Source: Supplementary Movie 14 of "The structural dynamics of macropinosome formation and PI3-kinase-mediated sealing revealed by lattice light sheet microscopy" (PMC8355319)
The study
The authors film living mouse macrophages in 3D to follow the plasma membrane and PI3-kinase (PI3K) products during macropinocytosis, the uptake of extracellular fluid into large vesicles formed from membrane ruffles. They compare untreated cells with cells given stimuli or a PI3K inhibitor.

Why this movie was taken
It appears to be the untreated control for cells exposed to the bacterial component LPS for 24 h; the condition is taken from the paper's text, as the movie's own description was not available. The cells are fetal liver macrophages expressing a plasma membrane marker (Mem-mNG) and AktPH-mSc, a probe that binds PIP3 and PI(3,4)P2, the products of PI3K. Left: the membrane marker as a solid surface rendering (blue-grey), which hides the cell interior. Right: same view as fluorescence intensity, membrane green, AktPH magenta, overlap pale. The clock (min:s) runs from 00:00 to 10:47, about 6.5 s per frame over 100 frames. The matching figure gives a region of 68 x 64 x 16 µm; no scale bar.

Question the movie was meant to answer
How does the surface of an untreated macrophage behave over about 11 min, and where and when does the AktPH signal appear?

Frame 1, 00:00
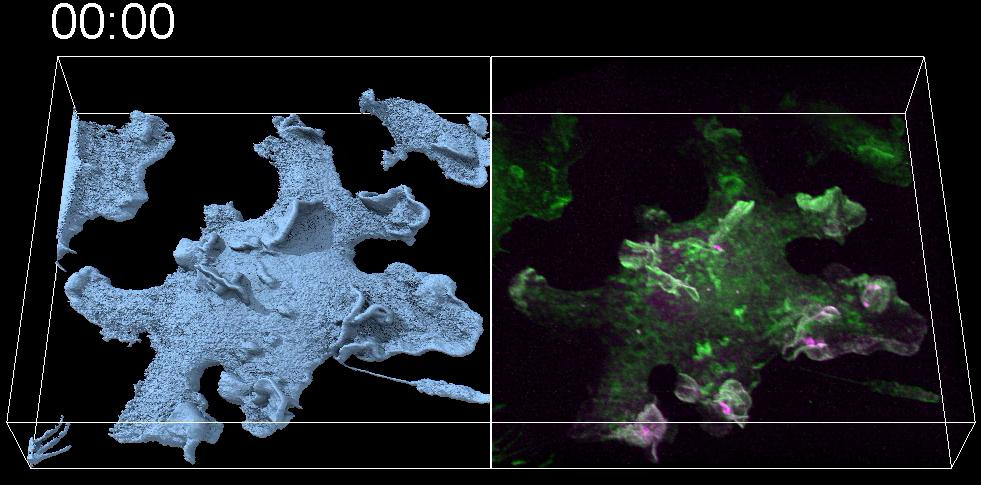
This macrophage samples its surroundings by macropinocytosis. Known from other work, actin polymerising beneath the plasma membrane pushes up sheet-like ruffles; some curl or fold into cups that close and carry extracellular fluid inward as macropinosomes. PI3K makes PIP3 in the membrane of ruffles and cups, which helps them close, and 5-phosphatases convert it to PI(3,4)P2. AktPH binds both lipids, so its recruitment reports recent PI3K activity without separating the two. Without LPS, the movie tests how much ruffling and PI3K signalling the cell sustains on its own, and whether the signal precedes, accompanies or follows ruffle folding.

The cell is already active and well spread, with several broad lobes and parts of neighbouring cells nearby. Tall, thin sheets stand on its dorsal surface, and curled, cup-like ruffles crowd the lobe ends, while much of the central surface is comparatively flat. AktPH is strongest in a few compact patches within the folded ruffles on three lobes; the large upright dorsal sheet has only a small spot near its base. PI3K products therefore seem confined to particular folds rather than spread along every ruffle. Patches could be closing cups or new macropinosomes, but the surface rendering hides the interior, so one frame cannot decide.

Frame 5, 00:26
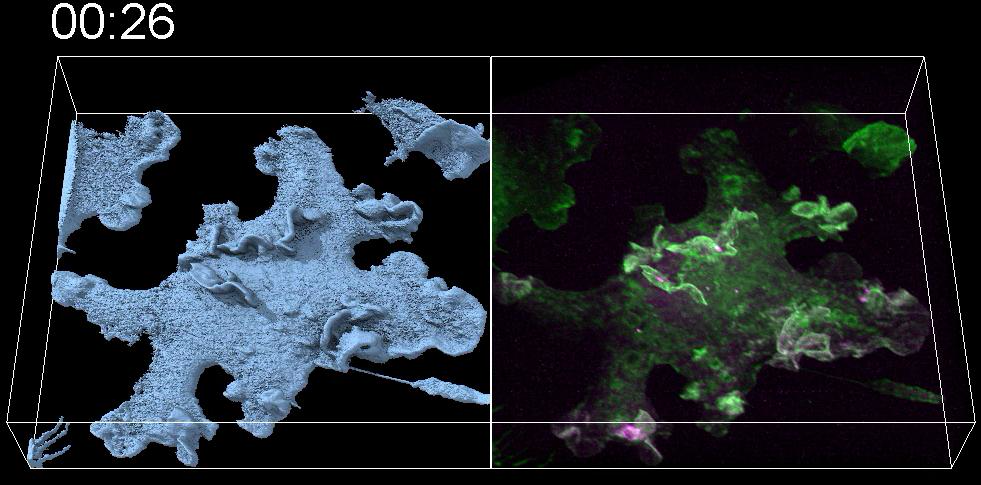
The macrophage remodels its ruffles within seconds, and its PI3K products come and go locally rather than all at once. The tall dorsal sheet loses height and crumples into a wavy ridge, with AktPH never spreading beyond a small spot near its base, so this sheet apparently retracts without forming an obvious cup. At the base of the broad right-hand lobe, a ruffle curls until its rim surrounds a small opening. AktPH is concentrated there until about 00:13, then fades to a weak signal along the folds, so here the patch precedes the near-closed shape. Lipid breakdown by phosphatases is a likely cause, though sealing is not visible.

On a lower lobe, AktPH also fades as the folds subside, while the adjacent lobe keeps a compact, bright patch. This could be a persistent cup or new macropinosome. A neighbouring cell raises a broad sheet without detectable AktPH, suggesting ruffles can extend without strong PI3K signalling, unless that cell expresses little probe.

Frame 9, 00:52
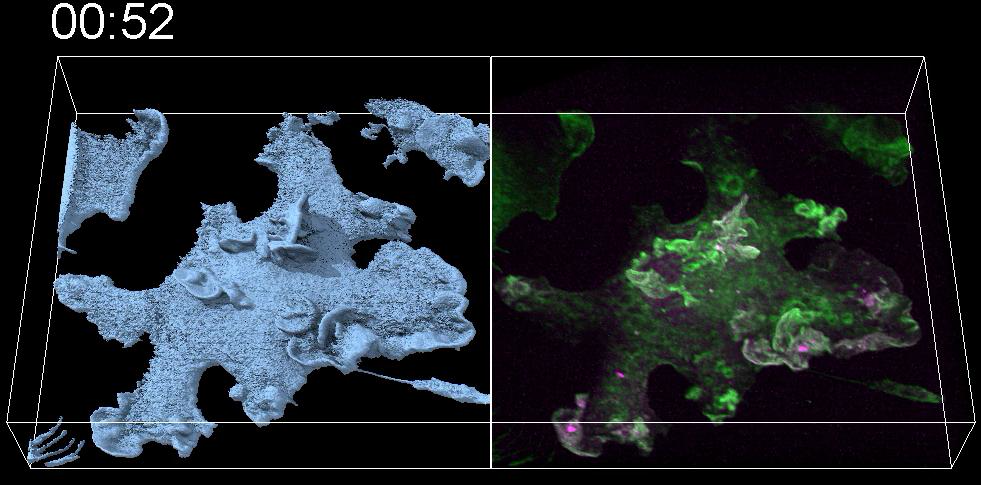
The macrophage renews its ruffles at several sites, and PI3K products now appear in two patterns. At the base of the broad right-hand lobe, the small opening disappears by 00:32, and a compact AktPH spot then emerges there at 00:39 and brightens. That order fits a cup that closed, with PI3K products concentrating on the new macropinosome, although a deep fold could look similar. Together with the earlier fading patch, it suggests two pulses of lipid at this site.

On the dorsal ridge, by contrast, AktPH spreads along the membrane as part of it rises again into a pointed sheet with a side flap. PI3K signalling here accompanies extension, so this site was not simply retracting, as I first thought.

On the lower lobe, the persistent patch shrinks and fades after about 00:39, while a second spot appears nearby as the margin folds up. The neighbouring cell's sheet collapses, still without detectable AktPH.

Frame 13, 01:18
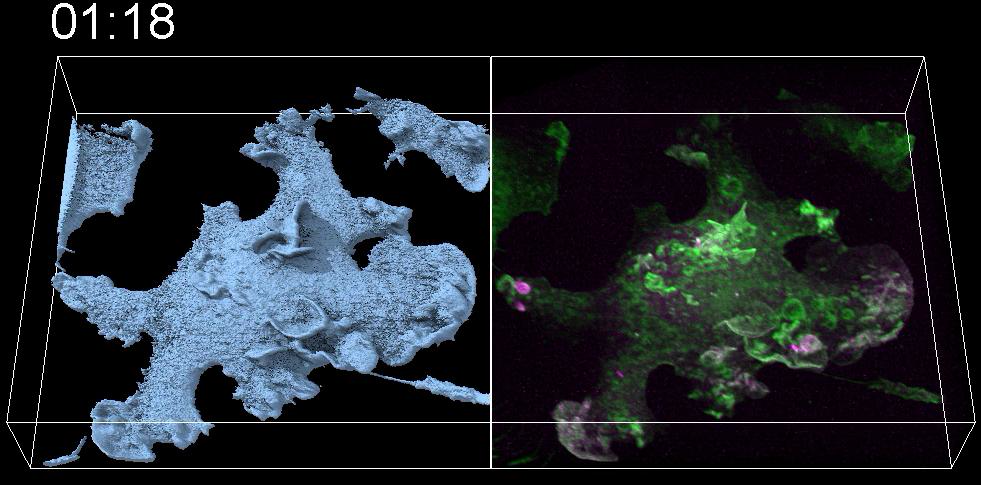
The macrophage is building new cups while older PI3K signals disperse and fresh ones appear, so ruffle shape and lipid signal do not follow one fixed order. At the base of the broad right-hand lobe, a curved ruffle sweeps into an open circular cup by 01:05 and stays open with only faint AktPH. Beside it, AktPH remains a compact spot until 01:12, then spreads over the outline of a rounded bulge at 01:18, as it would on the membrane of a new macropinosome, though sealing remains unseen.

At that lobe's far end, AktPH gathers at a fold until 01:05, then spreads weakly as the notched margin fills out into a smooth, rounded edge. The lower-left lobe similarly loses its marginal patch by 01:05 but keeps broad signal over its ruffle, while a separate spot farther in peaks at 01:05 and fades by 01:18. Lipid breakdown and fresh PI3K activity could both contribute.

The dorsal sheet loses most of its AktPH before its base curls cup-like at 01:18, leaving a small spot. On the left lobe, two AktPH spots appear at 01:05 without a large ruffle; one is gone by 01:18 while the other brightens, possibly marking small or hidden cups.

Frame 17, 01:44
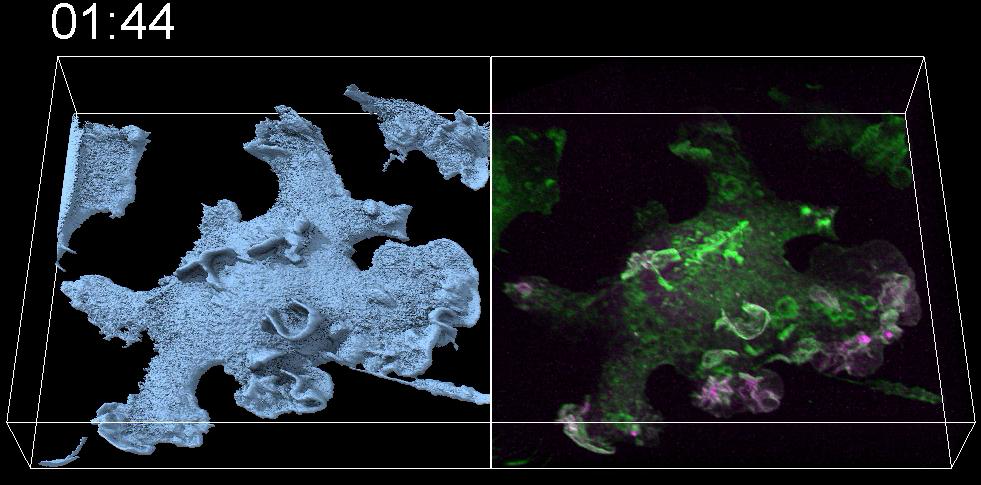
The macrophage shifts PI3K signalling to newly rising ruffles as older ones subside. The tall dorsal sheet shrinks to a knob and loses almost all its AktPH, while beside it, from about 01:25, a forked ruffle rises with AktPH along its folds. The lower-middle lobe similarly gains AktPH as its margin rears into petal-like folds, and new spots appear among ruffles at the far end of the broad right-hand lobe. Production at these sites therefore largely accompanies ruffle growth.

The open cup behaves differently: its curved wall extends around into a nearly complete ring and its mouth narrows, with AktPH still weak. Actin assembly can probably shape this cup without a strong lipid pulse, though one could come at closure.

Next to it, AktPH first covers more of the rounded bulge, reaching its widest spread as a bright, ring-edged body at 01:25, then disappears by 01:38 as the bulge flattens. A brief pulse over a round body is what a newly closed macropinosome losing its lipids would show; a collapsing fold remains possible because the surface hides sealing. The left-lobe patch peaks at 01:31 and is gone by 01:44, having lasted roughly half a minute.

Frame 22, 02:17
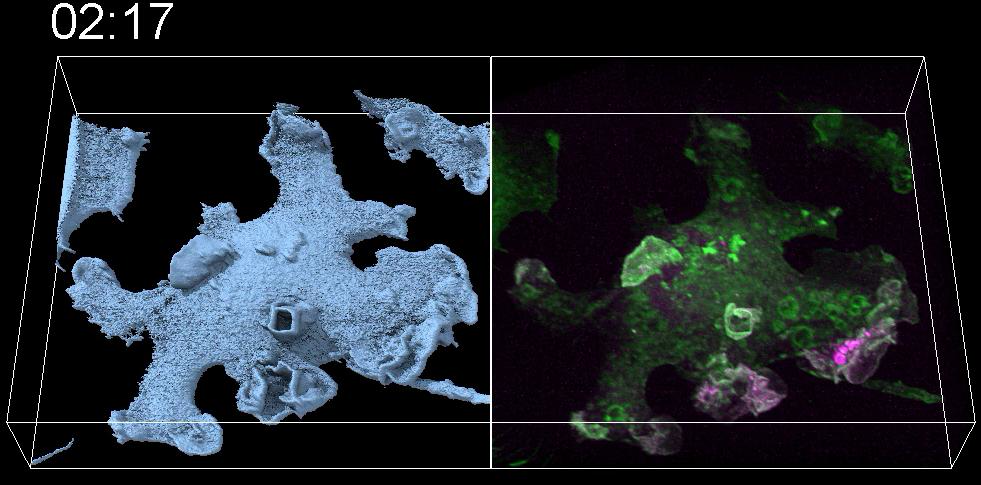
The macrophage raises membrane walls into cups with little PI3K product, while its strongest AktPH signal concentrates elsewhere. The open cup completes its wall by about 01:57 and its mouth narrows to a small square opening, which stays unsealed and only faintly AktPH-positive at 02:17. The forked dorsal ruffle merges into one broad, smooth flap, growing most after 02:04 while its AktPH stays weak; this weakens my claim that signalling largely accompanies growth.

On the lower-middle lobe, the petals rise into walls around a wide hollow, with AktPH spread along them and its brightest patches fading by 02:17. At the far end of the broad right-hand lobe, separate round AktPH spots appear one after another in a row along the base of the folds, from two at 01:44 to three by 01:51 and four by 01:58. Others form alongside and brighten as the first ones fade, leaving a tight group of bright bodies at 02:17. Small macropinosomes or cups closing in turn would give this sequence, although tight folds could also concentrate the signal.

Several membrane rings without AktPH lie in that lobe's base, with no matching surface cups. They are probably internal vesicles, perhaps older macropinosomes that have lost PI3K products.

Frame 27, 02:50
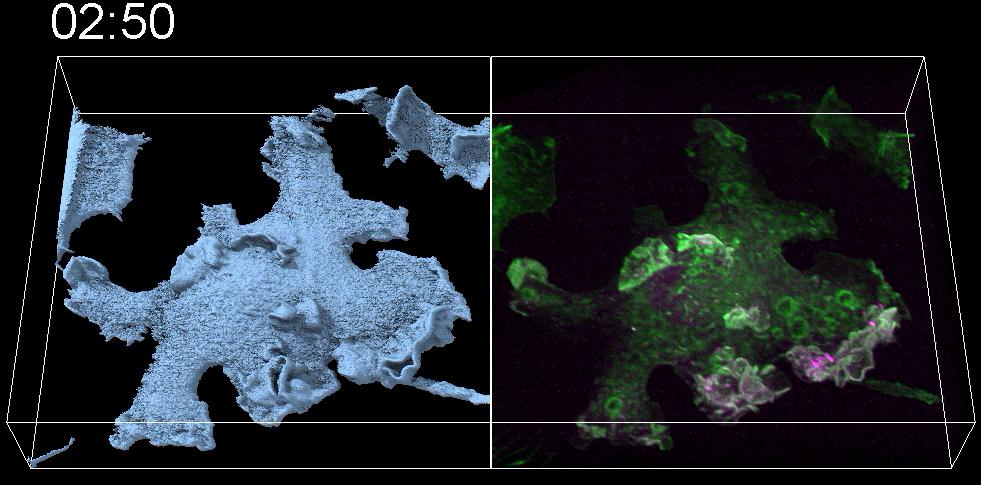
The macrophage closes the mouth of its long-watched dorsal cup without a strong PI3K signal. The square opening shrinks to a slit-like hole by 02:36 and is gone by 02:43, when the membrane marker still outlines a dark lumen; by 02:50 the lumen is lost and a knob with a small flap remains. AktPH stays weak and diffuse throughout, so no pulse accompanies the loss of the mouth, though one could come later. In macrophages elsewhere, blocking PI3K stops cups from closing but not ruffles from forming them (PMC4310286), so modest PI3K activity may suffice here; collapse of the walls without sealing also remains possible.

At the far end of the broad right-hand lobe, the bright AktPH bodies peak at about 02:23 and fade by 02:43 as the margin rises into a long, wavy wall, while other spots appear nearer the lobe's base from 02:36. Separate bodies losing lipids in turn fit several short-lived macropinosomes or cups better than one dispersing patch.

Beside the dorsal flap, which is crumpling, a new curved ridge grows from about 02:30 with little AktPH at first. The lower-middle lobe's walls fold inward, crowding its hollow, while AktPH remains spread along them. The membrane rings in the right-hand lobe persist without AktPH, as expected of older vesicles.

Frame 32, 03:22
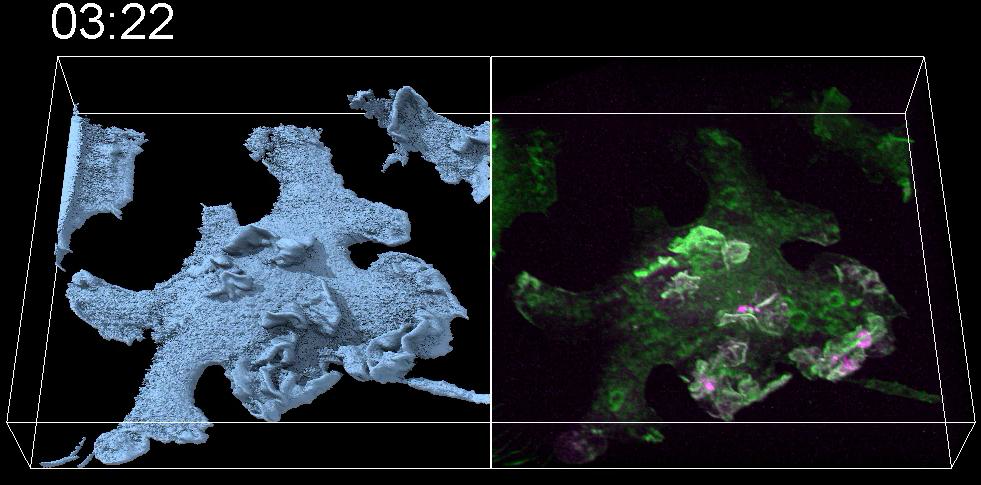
The macrophage concentrates PI3K products again as several ruffles fold. Where the long-watched cup lost its mouth, a flap fans out from 02:56 into a tall rounded sheet, and AktPH gathers near its base from 02:56, forming a compact spot by 03:03, about 20 s after the opening vanished. A second spot forms beside the first by 03:16. A pulse therefore follows the loss of the mouth; in M-CSF-stimulated macrophages AktPH likewise peaks over a minute after a ruffle has rounded into a cup (PMC4310286). The spots could mark newly sealed macropinosomes or fresh PI3K activity in the growing flap, and the interior remains hidden.

At the broad right-hand lobe's far end, the wavy wall crumples inward while several AktPH spots brighten by 03:22. In the lower-middle lobe, one bright spot forms at 03:03 and lasts as the walls fold together. Both fit cup formation or closure, but tight folds would also concentrate signal.

The old dorsal flap flattens as the neighbouring ridge rises, folds and curls, and small AktPH-positive ruffles sprout in front. The lower-left lobe rounds into a smooth bulge with faint, diffuse AktPH, probably cytosolic probe filling a swelling rather than a lipid patch.

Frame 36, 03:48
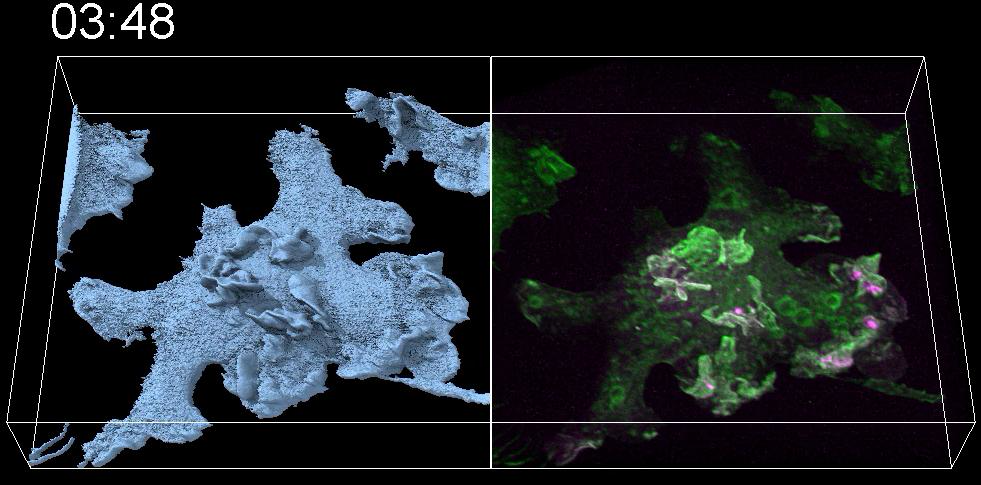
The macrophage moves its PI3K signalling to a fresh site while older signals condense or fade. At the upper corner of the broad right-hand lobe, a small fold visible at 03:29 rises into a pointed sheet by 03:42, and AktPH spots brighten with it, so here lipid production accompanies growth. Along the same lobe's end, the wall sinks while AktPH shifts among compact patches, strongest at the lower one at 03:42, as closing cups or tightening folds would do; beyond it the margin swells into a smooth, rounded edge with only hazy AktPH.

Where the long-watched cup closed, the flap narrows, then broadens into a spoon-shaped blade. Of the two AktPH spots near its base, the first fades by 03:48, about 45 s after it appeared, while its neighbour persists. Both hold their places as the flap moves, which favours discrete macropinosomes over signalling spread through the flap, but does not prove sealing.

The left dorsal ruffles enlarge into a folded cluster with AktPH spread along them and no compact patch. In the lower-middle lobe, the bright spot fades as the walls subside and a narrow blade rises. The lower-left bulge collapses into ruffles after 03:35, consistent with transient swelling. The AktPH-negative rings persist.

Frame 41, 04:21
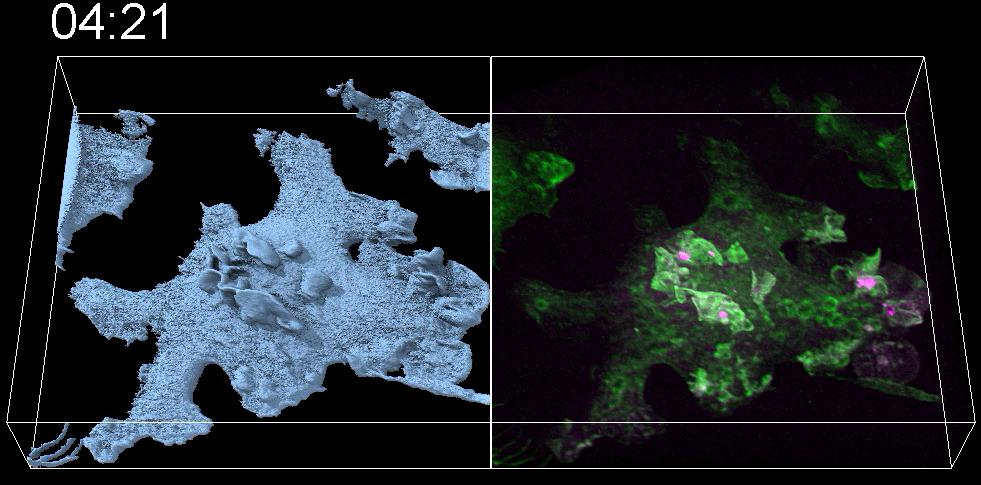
The macrophage condenses diffuse PI3K signalling into compact spots at two dorsal sites. In the left dorsal cluster, AktPH that lay along the folds gathers into a spot by about 04:01, with a second nearby by 04:15. In front of it, a ridge broadens into a large AktPH-positive sheet before a spot appears within it at 04:15 and brightens. Lipid spread along a ruffle, then concentrated, fits cups forming or closing inside these folds, though their interiors are hidden.

Where the long-watched cup closed, the blade shrinks to a knob and the second of its AktPH spots has nearly gone by about 04:01, some 45 s after it appeared. Macropinosomes losing their lipids would fit, but so would folds relaxing.

At the right-hand lobe's far end, a ruffle curls into a lipped, elongated cup by 04:08; its mouth narrows by 04:21, with AktPH concentrated beside it. At the upper corner, the spots merge into one bright patch, while the lower patch fades. Smooth rounded margins there carry hazy AktPH, probably cytosolic probe. The AktPH-negative vesicles persist.

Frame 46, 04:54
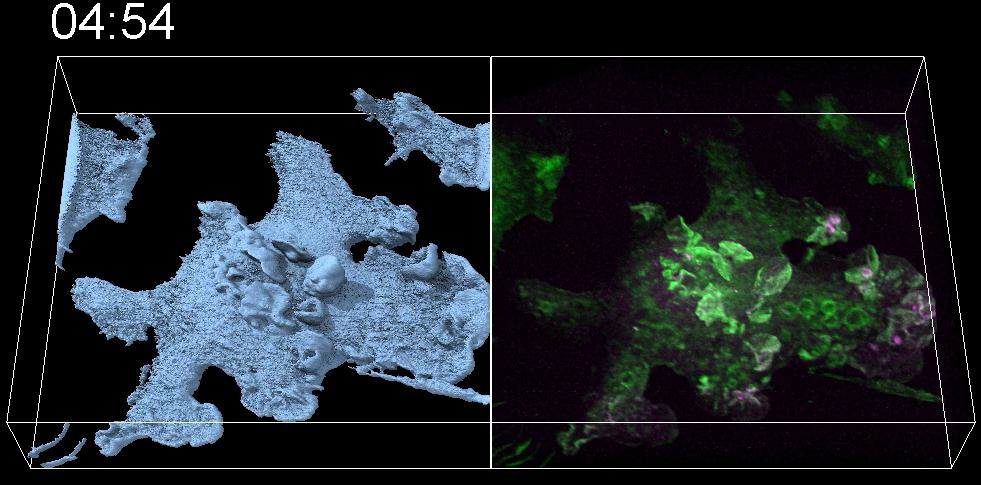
The macrophage clears PI3K products from its dorsal ruffles while raising new cups there with little AktPH. The spot in the front sheet is still visible at 04:34 and gone by 04:41, roughly 25 s after appearing, and those in the left cluster are nearly gone by 04:54, although the ruffles remain tall and folded. Phosphatases probably outpace PI3K at these sites; loss of lipid evidently does not require the ruffle to collapse at once.

Where the long-watched cup closed, the knob regrows into a broad, rounded sheet without a compact AktPH spot. In front of it, a ruffle curls into a small open cup by 04:34 and stays open. A second ring-like ruffle with a small mouth forms toward the lower-middle lobe by 04:54. Both are only weakly AktPH-positive, like the earlier cup before its mouth closed.

PI3K signalling moves to the periphery: AktPH brightens from 04:41 as the short lobe beside the right-hand lobe folds its margin, and gathers along the lower-middle lobe's advancing edge. The bright upper-corner patch fades by about 04:47, and a separate small spot appears beside it at 04:54. Another compact spot appears in the smooth lower margin of the right-hand lobe from 04:28, perhaps a small cup or vesicle.

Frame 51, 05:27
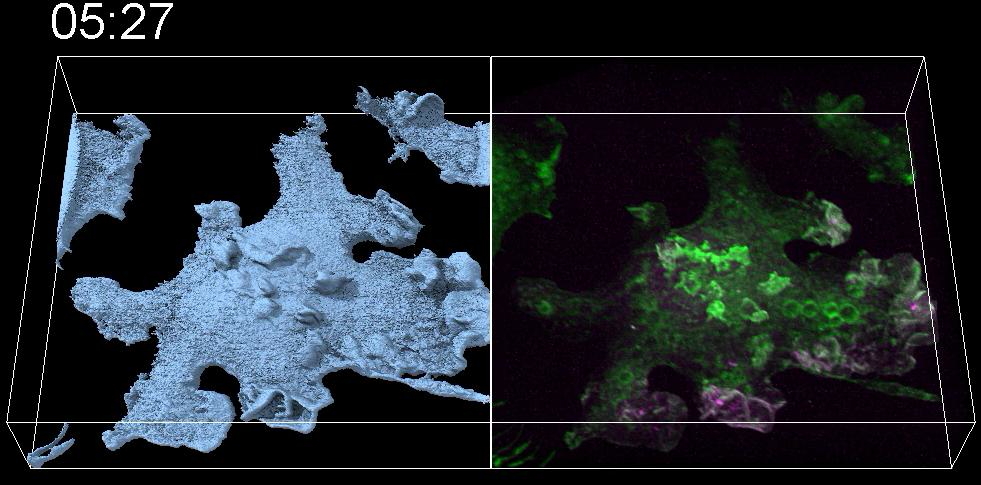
The macrophage dismantles its central dorsal ruffles while building PI3K-positive ones at its edges. The tall rounded sheet and left cluster sink into low ridges and knobs by 05:27, leaving crumpled folds rich in membrane marker; actin disassembly is the likely cause. Both small dorsal cups lose their mouths by about 05:13, becoming mounds that then shrink. Neither gains a distinct AktPH spot, so collapse is as plausible as sealing, though a delayed signal remains possible.

In the lower-middle lobe, folds rise from 05:00 into tall walls and struts around a deep, divided hollow. AktPH spreads along them from about 05:07 and forms bright spots, so PI3K signalling accompanies cup building here while the cavity is still open. Ruffles rising on the right-hand lobe's lower margin from 05:13 also carry AktPH.

Other signals are brief pulses: the upper-corner spot brightens until 05:07, then disappears by 05:20, and a compact spot at the right-hand lobe's outer edge peaks at 05:07 and persists. The short lobe's bright patch also peaks at 05:07 and fades after 05:13 as its margin opens into long, parallel folds. The AktPH-negative vesicles persist despite the turnover above them.

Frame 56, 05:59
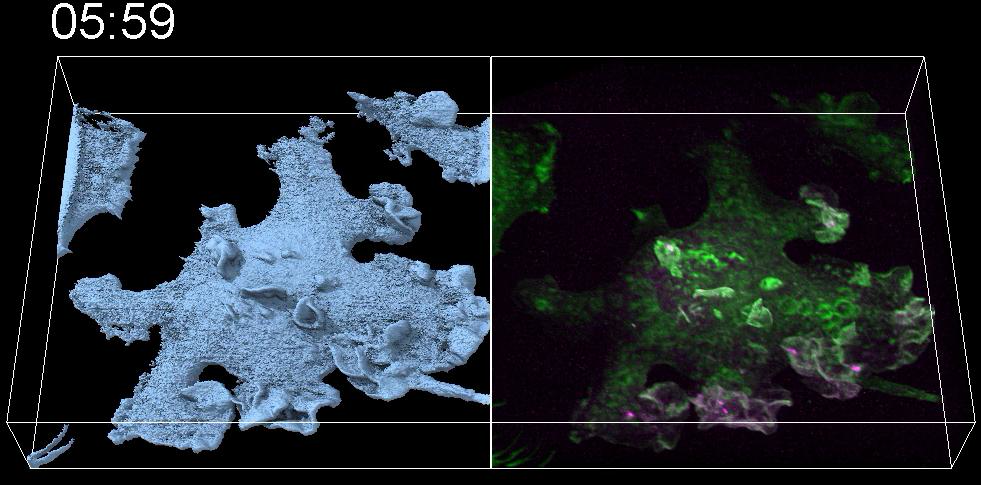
The macrophage starts new dorsal cups on a surface it has just cleared, while its strongest PI3K signalling stays at the margins. The last central ridges sink to short creases, but from about 05:40 a small fold beside them rises as a curved flap and wraps into a ring, leaving an open cup by 05:53. Its AktPH is weak, as in earlier dorsal cups, so actin can probably shape this wall with little PI3K product. Next to it, a low mound lengthens into a thin blade with some AktPH along it, and on the left dorsal edge a knob curls into a small hollow with diffuse AktPH.

On the right-hand lobe's lower margin, low ruffles grow into large, curved walls around hollows. AktPH lies diffusely along them first; one compact spot appears at 05:53 and a second at 05:59, after most of the growth, as expected if lipids concentrate in deepening cups or tight folds.

The lower-middle lobe's deep hollow opens out into a frilled margin and its spots, brightest near 05:40, diminish, so that divided cavity probably did not seal as a whole. A spot also brightens in the lower-left lobe's ruffles. The AktPH-negative vesicles remain, though dimmer and less neatly aligned.

